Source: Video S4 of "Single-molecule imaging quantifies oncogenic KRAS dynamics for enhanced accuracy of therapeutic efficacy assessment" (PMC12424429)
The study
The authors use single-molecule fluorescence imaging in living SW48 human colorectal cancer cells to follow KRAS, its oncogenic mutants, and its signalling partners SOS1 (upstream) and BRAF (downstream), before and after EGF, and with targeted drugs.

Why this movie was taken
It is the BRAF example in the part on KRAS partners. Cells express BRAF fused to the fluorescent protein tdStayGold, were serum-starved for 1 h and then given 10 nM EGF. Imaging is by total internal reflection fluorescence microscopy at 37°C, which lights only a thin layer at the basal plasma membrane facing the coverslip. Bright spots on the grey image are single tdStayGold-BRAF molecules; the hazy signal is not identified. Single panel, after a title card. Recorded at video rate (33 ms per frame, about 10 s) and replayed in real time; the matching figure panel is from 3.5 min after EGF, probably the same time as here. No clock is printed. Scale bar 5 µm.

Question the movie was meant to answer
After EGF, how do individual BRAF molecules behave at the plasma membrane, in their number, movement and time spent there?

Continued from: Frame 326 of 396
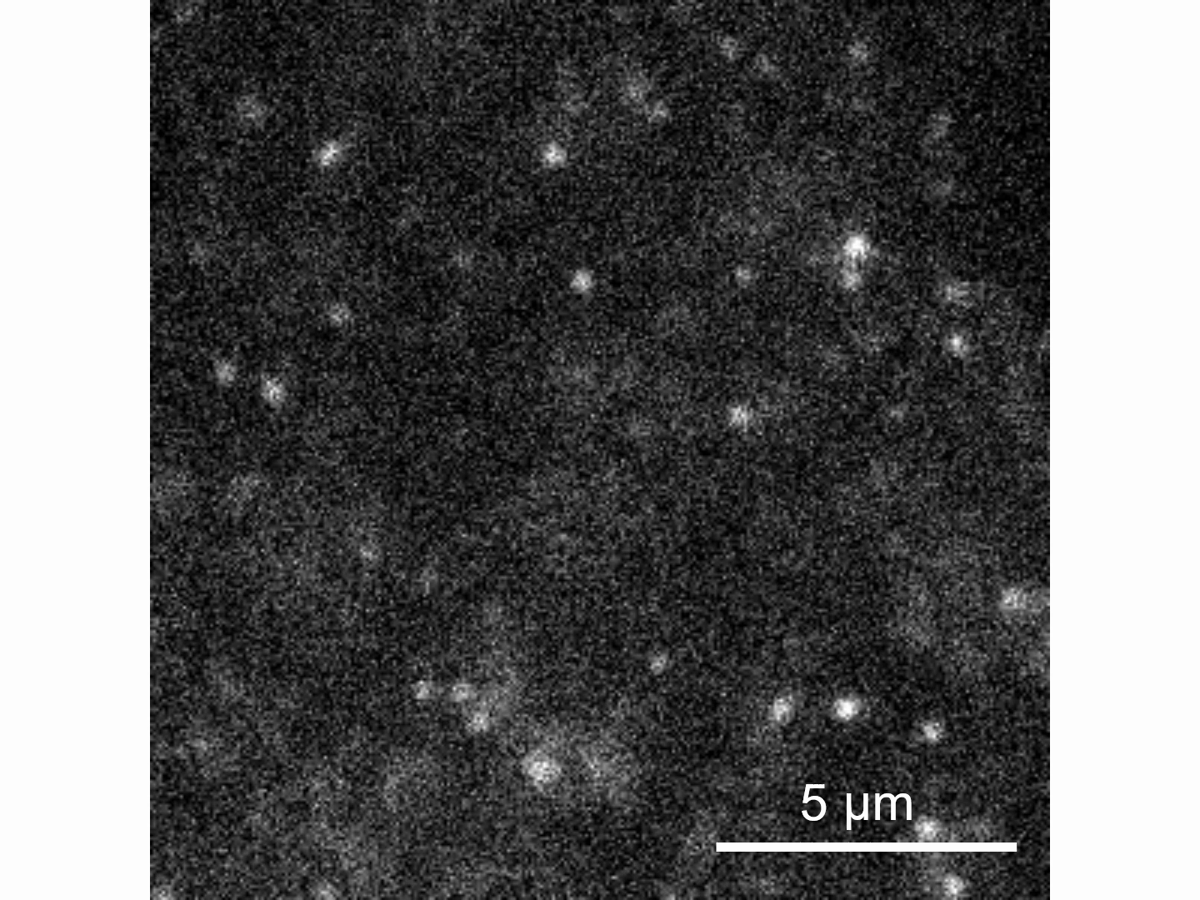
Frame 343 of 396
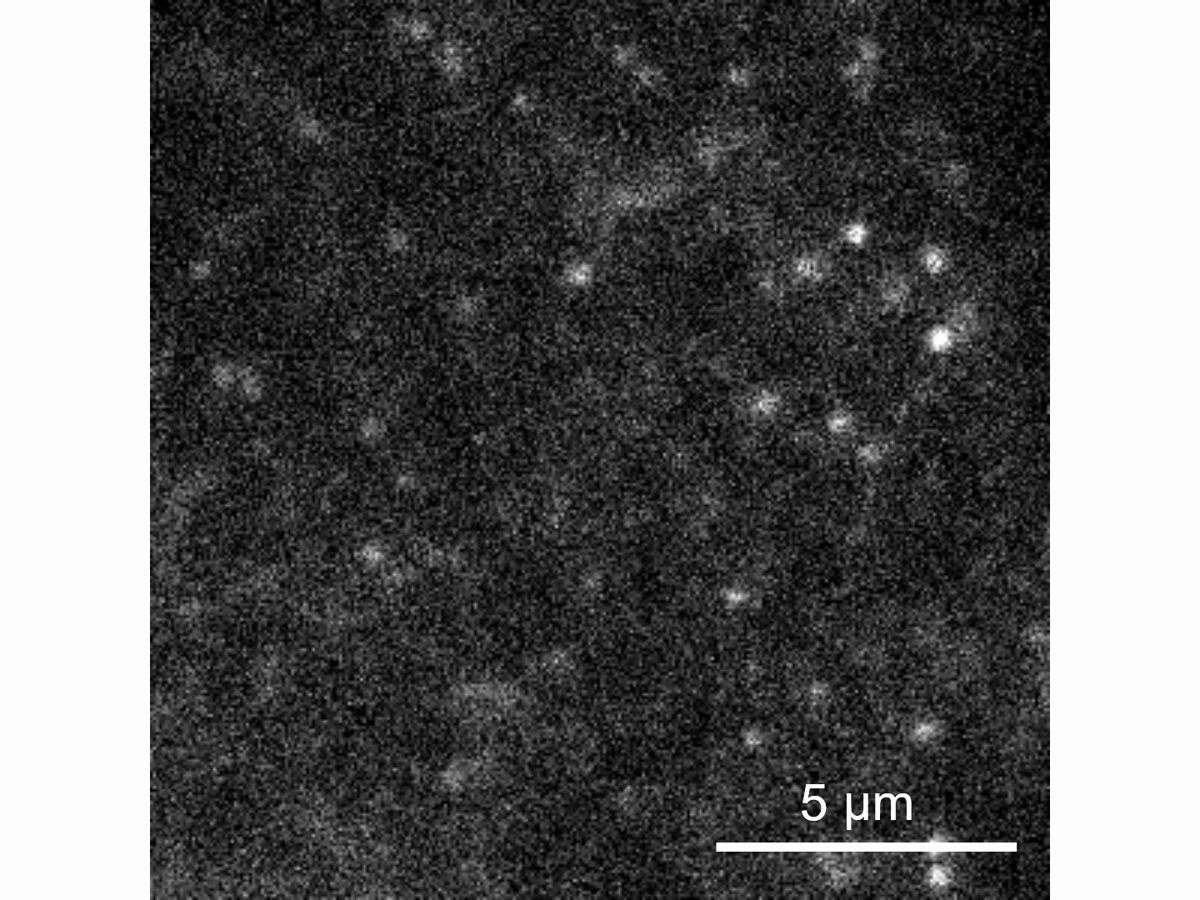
Long-lived BRAF states dominate the right side over this 0.56 s, while turnover disperses the lower-centre cluster. There, one BRAF holds its site for about 0.3 s as the others are lost, and mainly diffuse signal remains at the end. This weakens the idea of a stable KRAS-rich patch, although one could empty and refill.

Near the upper centre, a BRAF stays within about 0.2 µm throughout, as do others at the upper and lower right, probably held by more than KRAS alone. A neighbour at upper right brightens markedly after about 0.3 s without leaving, so a second BRAF could have joined, or its depth changed.

Two BRAFs on the left probably persist side by side: one is nearly fixed while the other wanders about 0.4 to 0.8 µm away. A shared confinement zone explains this better than a dimer, which would appear as one spot.

Meanwhile, one BRAF at the far lower left appears and is lost within 0.2 s, and two bright ones at lower right fade or leave within 0.1 s.

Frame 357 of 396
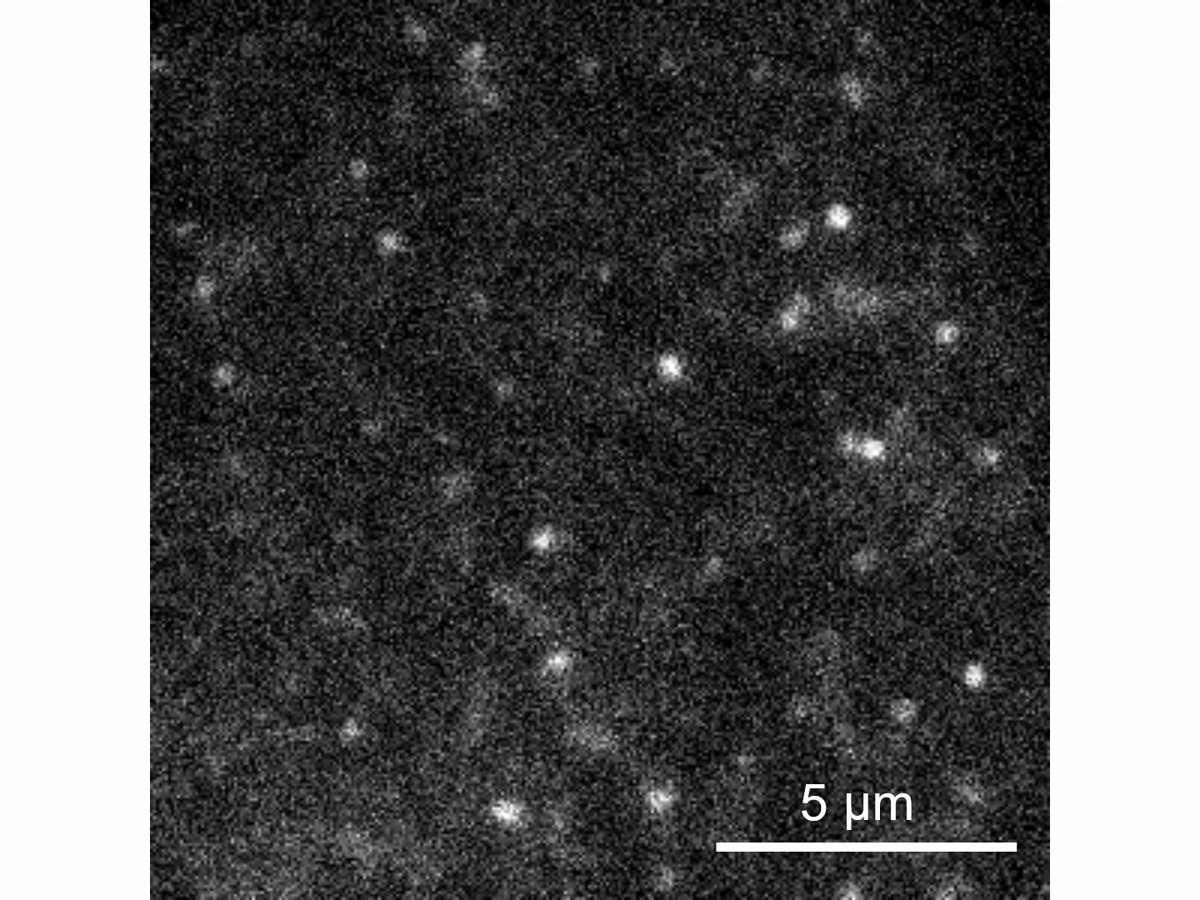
BRAF shows both extremes of membrane behaviour over this 0.46 s: long stays on the right and fresh captures near the centre. The two brightest BRAFs at upper right persist. One stays within roughly 0.15 µm while flickering, and the other shifts about 0.4 µm early, then holds still, again suggesting KRAS-borne drift followed by anchoring.

Just right of centre, two BRAFs probably stay neighbours throughout, closing from about 0.7 to 0.4 µm without merging. Diffuse signal flares around them in one view and has largely cleared within 0.1 s, perhaps from fast-moving or cytosolic BRAF. A shared membrane patch explains this better than a stable dimer. A third BRAF nearby is lost about halfway through.

Near the centre, a bright BRAF appears within 0.1 s and moves about 0.5 µm in the next 0.07 s, as expected for a mobile KRAS complex. On the left, the nearly fixed BRAF remains, but its companion is lost. At lower centre, one BRAF settles for about 0.23 s and others appear, so this dispersed region is refilling.

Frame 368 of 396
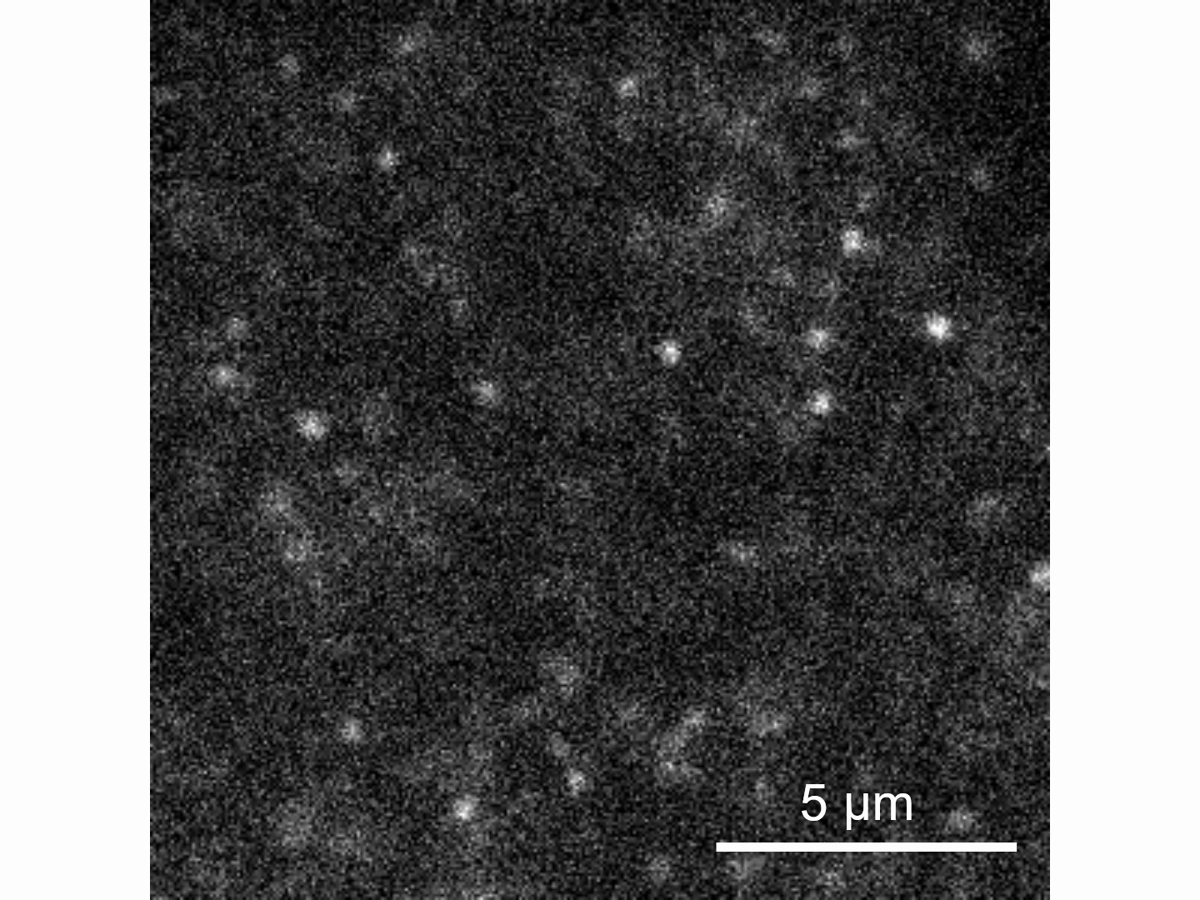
BRAF molecules differ mainly in how firmly the membrane holds them over this 0.36 s, while capture still roughly offsets loss. Two dimmer BRAFs on the left and at lower left barely leave their sites, and the right-hand upper BRAF stays within about 0.2 µm and brightens. A bright neighbour drifts about 0.5 µm, probably carried by mobile KRAS or lipid.

The long-lived lower-right BRAF, already dimmer and moving again, is lost after about 0.27 s. If it was one molecule since it appeared, it stayed about 3.9 s, drifting, then pausing for over a second, then loosening before release or bleaching.

Some BRAFs seem to slow while bound. One near the bottom moves roughly 0.8 µm over about 0.2 s, then nearly stops. The central BRAF noted as mobile dims and is now confined to about 0.4 µm, as if each had gained an extra lipid or scaffold contact. Another below the centre drifts, pauses beside a brief neighbour, then dims and is lost.

Right of centre, the close pair is lost within 0.07 s. Signal returns about 0.25 µm away, and another BRAF then settles 0.7 to 0.9 µm off. Rebinding in a favourable patch is possible, but so are blinking and chance. Fresh BRAFs on the left and at the right edge offset these losses.

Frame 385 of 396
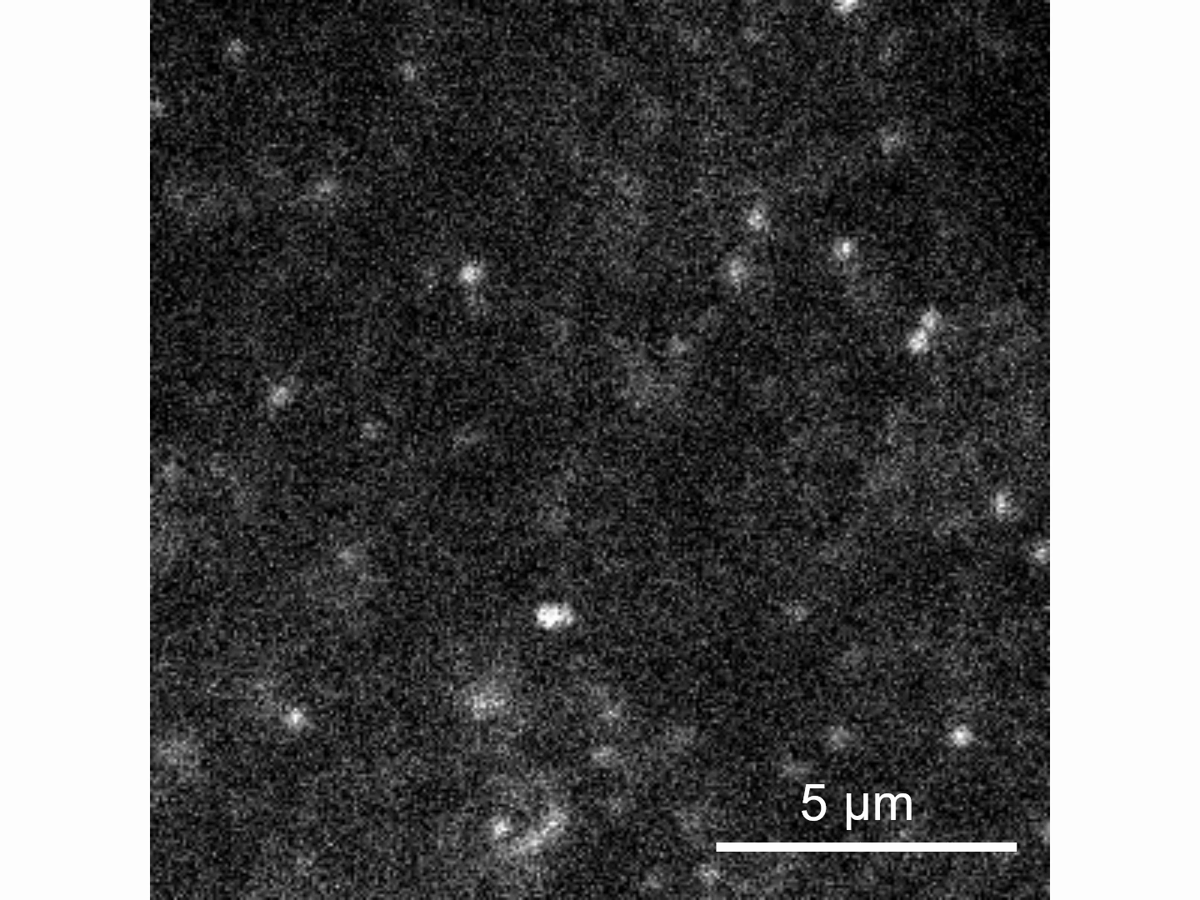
BRAF capture brings in several bright molecules over this 0.56 s, while loss roughly keeps pace. Below the centre, one BRAF appears within 0.1 s, moves up to about 0.8 µm in the next 0.1 s, then drifts only about 0.6 µm over roughly 0.36 s, again suggesting slowing after capture. A neighbour shows briefly, and at the end the signal lengthens into a double-lobed shape. A second BRAF alongside is possible, but earlier merged signals separated.

The central BRAF stays within about 0.2 µm for nearly 0.5 s, then fades within 0.1 s to a faint spot, by release, bleaching or blinking. Toward the upper right, one BRAF holds nearly still for about 0.2 s and is lost within 0.07 s. Its neighbour shifts about 0.3 to 0.4 µm and fades, but signal returns beside its site about 0.1 s later, first as a close pair and then as one spot, so this is recapture, blinking or a brief neighbour and not a clean loss.

At the right, one bright BRAF gives way to two dimmer ones. They fade from view, then a pair holds about 0.5 µm apart for 0.27 s. A dimer parting is possible, but the gap leaves fresh captures equally plausible.

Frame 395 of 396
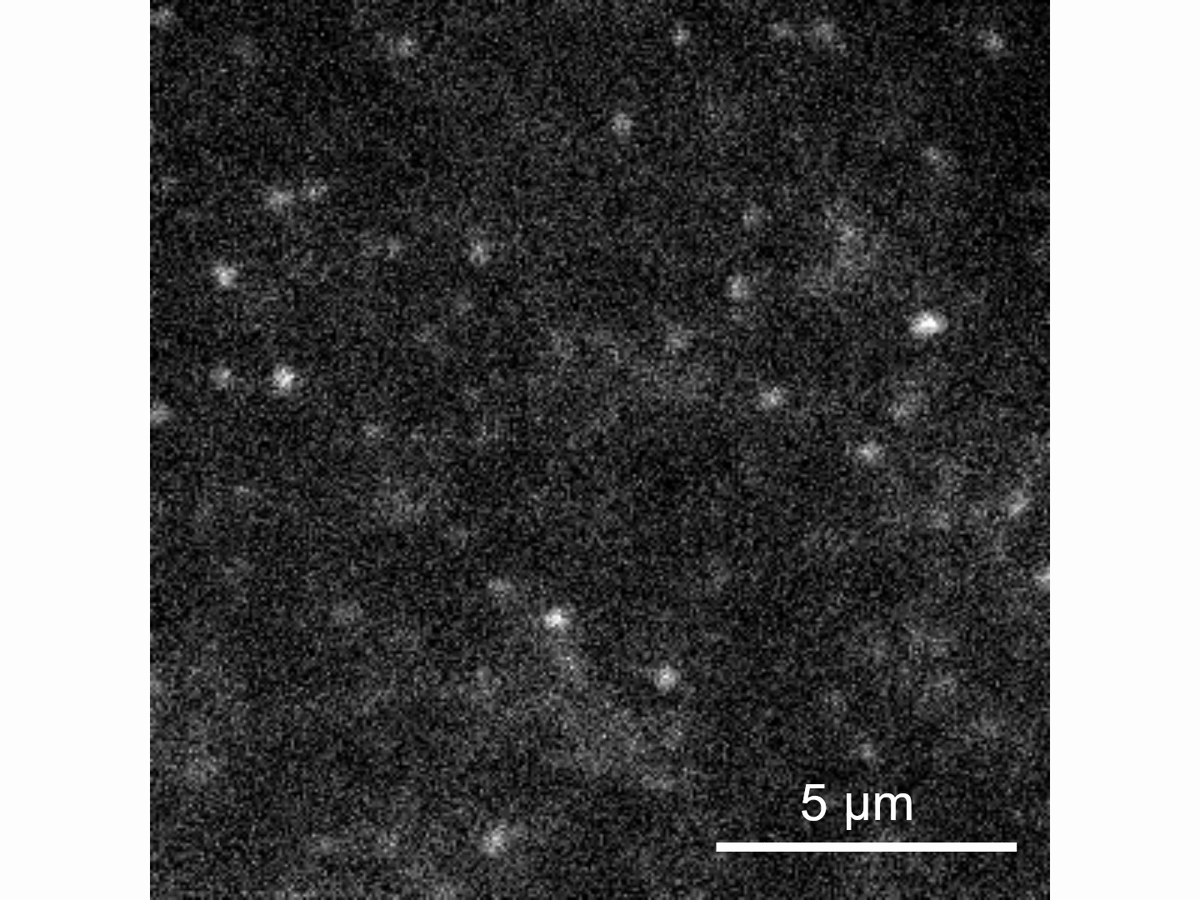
BRAF ends the movie as it has run throughout: sparse molecules caught and lost in near balance, over stays from under about 0.13 s, as for a bright flash near the bottom, to several seconds in earlier tracks. The slowing I inferred below the centre gains support, because that BRAF now keeps within about 0.15 µm for all 0.33 s. Its double-lobed signal becomes compact within 0.07 s, so any companion was brief.

The central BRAF that had faded recovers over about 0.1 s, roughly 0.2 µm from where it dimmed, then weakens again. Bleaching therefore cannot explain its fading, whereas blinking, a shift in depth or local recapture can.

On the left, the nearly fixed BRAF is missing for a single frame and is back at its site in the next, so it was probably blinking and has now held there for about 2.7 s. It and a brighter BRAF about 1 µm away stay confined without merging. Between them and the centre, another BRAF shifts only about 0.3 µm while brightening, then is lost within 0.1 s, by release or bleaching.

The right-hand pair holds about 0.4 µm apart for nearly 0.5 s in all, then appears as one brighter, elongated signal. That could be dimerisation, but the movie stops before showing whether they part. It therefore supports mixed mobile and anchored BRAF states after EGF; EGF's own contribution cannot be judged without a pre-EGF view.

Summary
EGF is known from other work to load KRAS with GTP through its receptor, Grb2 and SOS1. KRAS-GTP then captures cytosolic BRAF at the plasma membrane, where lipid contact helps open it and lets it dimerise and phosphorylate MEK; structural work indicates that KRAS binding without membrane recruitment is not enough (PMC10387098). The movie samples about 10 s (frames 92 to 395), probably 3.5 min after EGF, so it shows ongoing exchange and not the onset of recruitment. BRAF stayed sparse, at roughly 20 to 35 clear molecules in 15 × 15 µm. The number drifted up near frames 130 to 170, down by about a third near frames 222 to 266, then partly recovered. Most stays were short: about three quarters of the tracks seen for at least 0.1 s ended within 0.5 s. A few lasted far longer. A still BRAF at lower left held one site for about 4.4 s (frames 92 to 224, with a two-frame dark gap). A lower-right one probably lasted 3.9 s (frames 249 to 365), drifting and then pausing. A left-edge BRAF halved in brightness in place near frame 220, later wandered about 1.1 µm and settled, and may be a single molecule followed for most of the movie. Mobile BRAF was probably carried by KRAS, and still BRAF held by extra lipid or protein contacts. Most neighbouring BRAFs passed or parted. The last right-hand pair merged at frames 385 to 395, but its fate is unknown.

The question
The movie answers this partly. In number, capture and loss nearly balance, with slow swings of about a quarter either way. Movement is mixed: clear tracks of 0.3 s or more spread at about 0.1 µm²/s on average, some molecules shift 0.5 to 1 µm within tenths of a second (frames 251 to 266), and in about a quarter of 0.3 s windows BRAF stays within 0.1 µm (compare frames 326 to 343 and 385 to 395). Visible stays range from about 0.1 s to 4 s or more. Crossing molecules can swap identity, so the share of long stays is approximate: 2 to 14% exceed 1 s, depending on how strictly tracks are linked. Loss could be release, bleaching or blinking, and a few fixed spots could be stuck to the glass. Without a pre-EGF view, the movie cannot show whether EGF changed any of these, and it does not show kinase activity.

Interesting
1. BRAF seems to switch mobility within one stay, drifting and then stopping (frames 316 to 326, 368 to 395), and a long-held BRAF can loosen again (frames 271 to 304, at the left). This could mark cysteine-rich-domain contact with lipid, or scaffold binding; in other cells active KRAS itself alternates between fast, intermediate and immobile states (PMC7060040). Confidence is moderate. State-switching analysis of tracks, comparing RAS-binding-domain and cysteine-rich-domain mutants, would test it.

2. Lost BRAF signal often returns nearby. New tracks start within 0.3 µm of a vanished one several times more often than chance for about 0.7 s, and the lower centre gains about 1.5 times the average number of new BRAFs. Local recapture by KRAS-GTP could explain this, but blinking, brief dimming or broken tracks would do the same. Pairs 0.5 to 1 µm apart are no commoner than chance, so simple proximity gives no support for KRAS-rich domains on that scale. Confidence in recapture is low. Two-colour KRAS and BRAF tracking, with a membrane-anchored tdStayGold to measure blinking, would test it.

3. A faint signal right of centre keeps one place for nearly the whole movie. It has the width of a single molecule and fades out briefly around frames 288 to 298, so a camera defect is unlikely. It could be a stable binding site or a molecule stuck to the glass. Confidence is very low. Untransfected cells and cell-free glass would test it.

